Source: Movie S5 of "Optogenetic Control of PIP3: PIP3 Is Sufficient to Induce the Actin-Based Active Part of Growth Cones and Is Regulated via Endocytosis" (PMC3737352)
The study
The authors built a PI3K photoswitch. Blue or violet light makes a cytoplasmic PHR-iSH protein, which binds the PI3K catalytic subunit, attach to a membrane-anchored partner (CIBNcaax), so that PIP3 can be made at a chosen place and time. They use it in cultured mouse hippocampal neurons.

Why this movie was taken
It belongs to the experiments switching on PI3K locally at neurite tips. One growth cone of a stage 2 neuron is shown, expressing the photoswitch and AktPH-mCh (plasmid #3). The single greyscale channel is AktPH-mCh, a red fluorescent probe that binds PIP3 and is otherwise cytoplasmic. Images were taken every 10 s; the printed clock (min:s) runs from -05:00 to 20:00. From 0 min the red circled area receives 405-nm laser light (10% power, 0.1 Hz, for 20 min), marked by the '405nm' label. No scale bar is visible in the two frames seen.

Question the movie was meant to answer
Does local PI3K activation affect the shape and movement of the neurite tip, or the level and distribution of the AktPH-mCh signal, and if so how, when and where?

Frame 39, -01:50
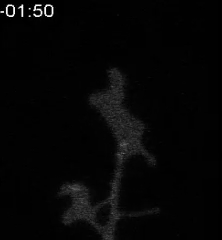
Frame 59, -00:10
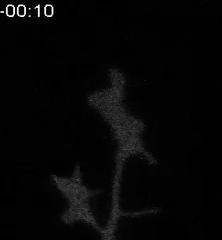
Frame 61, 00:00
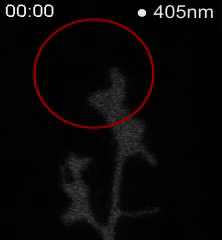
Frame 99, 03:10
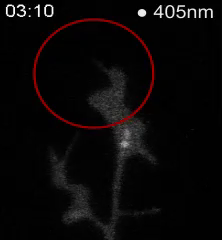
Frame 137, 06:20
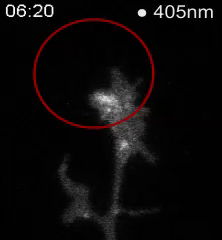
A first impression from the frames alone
AktPH-mCh rises about three minutes before the growth cone first spreads. The diffuse AktPH-mCh signal climbs from about 01:30 and is clearly raised by 04:10-04:20 while the outline stays almost as before light. The first sheet appears only at about 04:30-05:10. PIP3-to-actin coupling is usually described in other cells as taking seconds to tens of seconds, so this lag suggests a threshold, a slow intermediate step (Rac activator recruitment, loosening of adhesions, membrane supply) or an excitable actin network that must be primed. The jump from a still tip to repeated full-size sheets looks more like a switch than a graded response. The lag and order are seen. The threshold is inference.

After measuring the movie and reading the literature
Lipid signal rises minutes before growth cone spreads
In one neurite tip where light switched on PI3K, the PIP3 probe began to brighten within about one to two minutes but the tip spread only at about 4.5 minutes; one of two further tips showed the same order and one did not, and no on/off threshold was shown.

What cannot be tested here comes first: there is no light-dose series, Rac sensor, volume marker or light-only movie, so the proposed threshold and its mechanism stay untested.

A growth cone almost still for five minutes was lit with 405 nm over its distal half to switch on PI3K. Does the PIP3 probe rise well before the tip spreads? In this cone it does. The median AktPH-mCh signal in a fixed core of the lit half bends upward at about 30 s (3 SD crossings at 60-130 s) and reaches 1.30x at 240 s; the unlit proximal half climbs faster. A neighbouring unlit branch stays flat, excluding gain, focus or bleaching. Lit area is at most about 1.16x through 270 s, then 1.71x at 300 s. Edge turnover stays at pre-light values until 260 s and is more than fivefold higher by about 310 s. The lag is roughly 2.5-3.7 min. It is not a perfectly still outline: whole-cone area creeps up from 120-210 s.

The order holds in 2 of 3 lit AktPH cones: this one and the first in Movie S4. In the second S4 cone area rose while the probe stayed flat. Movie S6 shows fans roughly 3 and 4.7 min after light, without a PIP3 signal to compare.

The interpretation needs trimming. Edge motion starts abruptly, but the response is not all-or-none: sheets peak at 2.0x, 3.2x, 3.6x, 4.4x and 4.8x the resting area. A slow ramp is also normal for these cells: the paper's mean of 11 cones leaves baseline at about 1 min and is still rising at 20 min (Fig. S1), whereas HEK cells plateau in about 70 s at the same laser setting. Slow PIP3 build-up could therefore set much of the delay. In Movie S7, one event, PI3K recruitment plateaus by 60 s and the sheet opens at 110-120 s, so some wait may follow recruitment. The probe is partly cytoplasmic, and the paper itself infers movement of cytoplasm, so some early rise may be thickening.

The source already plots both halves from this movie: filopodia near zero until about 4 min (Fig. 5E) and a kymograph with a still edge until about 5 min (Fig. 8D). I found no statement of the lag in the passages read. PIP3 first and shape change later is known in neutrophils, and a threshold-plus-time account exists for Rac1 ruffles. What is left as new is a measured lag in one cone: real but modest.

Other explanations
1. Thickening or cytoplasm inflow, about 20% as the main cause. AktPH-mCh is also cytoplasmic and there is no volume marker. For: the paper infers redistribution of cytoplasm; the unlit proximal half rises more. Against: shaft and neighbouring branch are flat; MβCD leaves mean signal flat under the same light, although that does not separate thickness from PIP3; non-switch controls do not gain signal (Fig. 5B).

2. Internalised PIP3 carried inward, about 70% as a contributor to the proximal half only. For: puncta from 50-80 s and the source's Fig. 8. It does not remove the distal lead, where median and 25th percentile also rise.

3. A strict threshold or excitable switch, about 20%. For: edge turnover rises about fivefold within 30-40 s in this cone. Against: sheets grow in steps, not full-size from the start; S4 cone 2 fails; no dose series.

4. Chance timing of a spontaneous bout, about 10%. One cone; but it was almost still for 5 min before light and active from 270 s to the end, and non-switch cones do not enlarge (Fig. 5C).

5. Gain, focus or bleaching artefact, about 2%: flat neighbouring branch.

6. Early sheets too dim to segment, about 5%: thresholds 12 and 15 agree against a 35-level core.

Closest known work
Nearest: PMC3737352 (source, opened). Same movie and both component curves plotted. Left as new: only the alignment of the two and a number for the lag, in one cone.

PMC2518103 (opened): synthetic PI3K activation in HL-60 cells; PIP3 in about 30 s, polarisation within a minute, polarised PIP3 after about a 1-min delay with actin-dependent positive feedback. Same: PIP3 first, shape later. Differs: neutrophils, faster.

PMC8042924 (opened): PA-Rac1 ruffles need continuous light; threshold Rac1 plus time for downstream steps proposed. Differs: Rac1, not PI3K or neurons.

PMC6220176 (opened): describes the Ras-PI3K network as excitable and all-or-none, and protrusions after forced PI3K activation. Differs: its measured lag is protrusion to ERK.

PMC8497901 (opened): NGF-induced axonal PIP3 microdomains and actin patches as filopodia precursors. Differs: no local optogenetics or growth-cone spreading.

PMC6432713 (abstract opening only): excitable Ras triggers PIP3 symmetry breaking in Dictyostelium.

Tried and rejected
'Repeated full-size sheets' (peaks grow 2x to 4.8x). Gain, focus and bleaching artefact (flat neighbouring branch). Area lag as a segmentation effect (two thresholds and a brightness-scaled threshold). S4 was analysed by approximate inversion of its colour table, so its folds are rough; its cone 2 went against the reading. S7 circle detection first failed and was redone; its area at a fixed threshold climbs from 10 s with brightening, so the sheet was timed by eye as well. In S6 cone 1, Lifeact area drifts up from about frame 16, well before the clear fan, so that delay is soft. S8 and S9 were set aside because the cones were already spread.

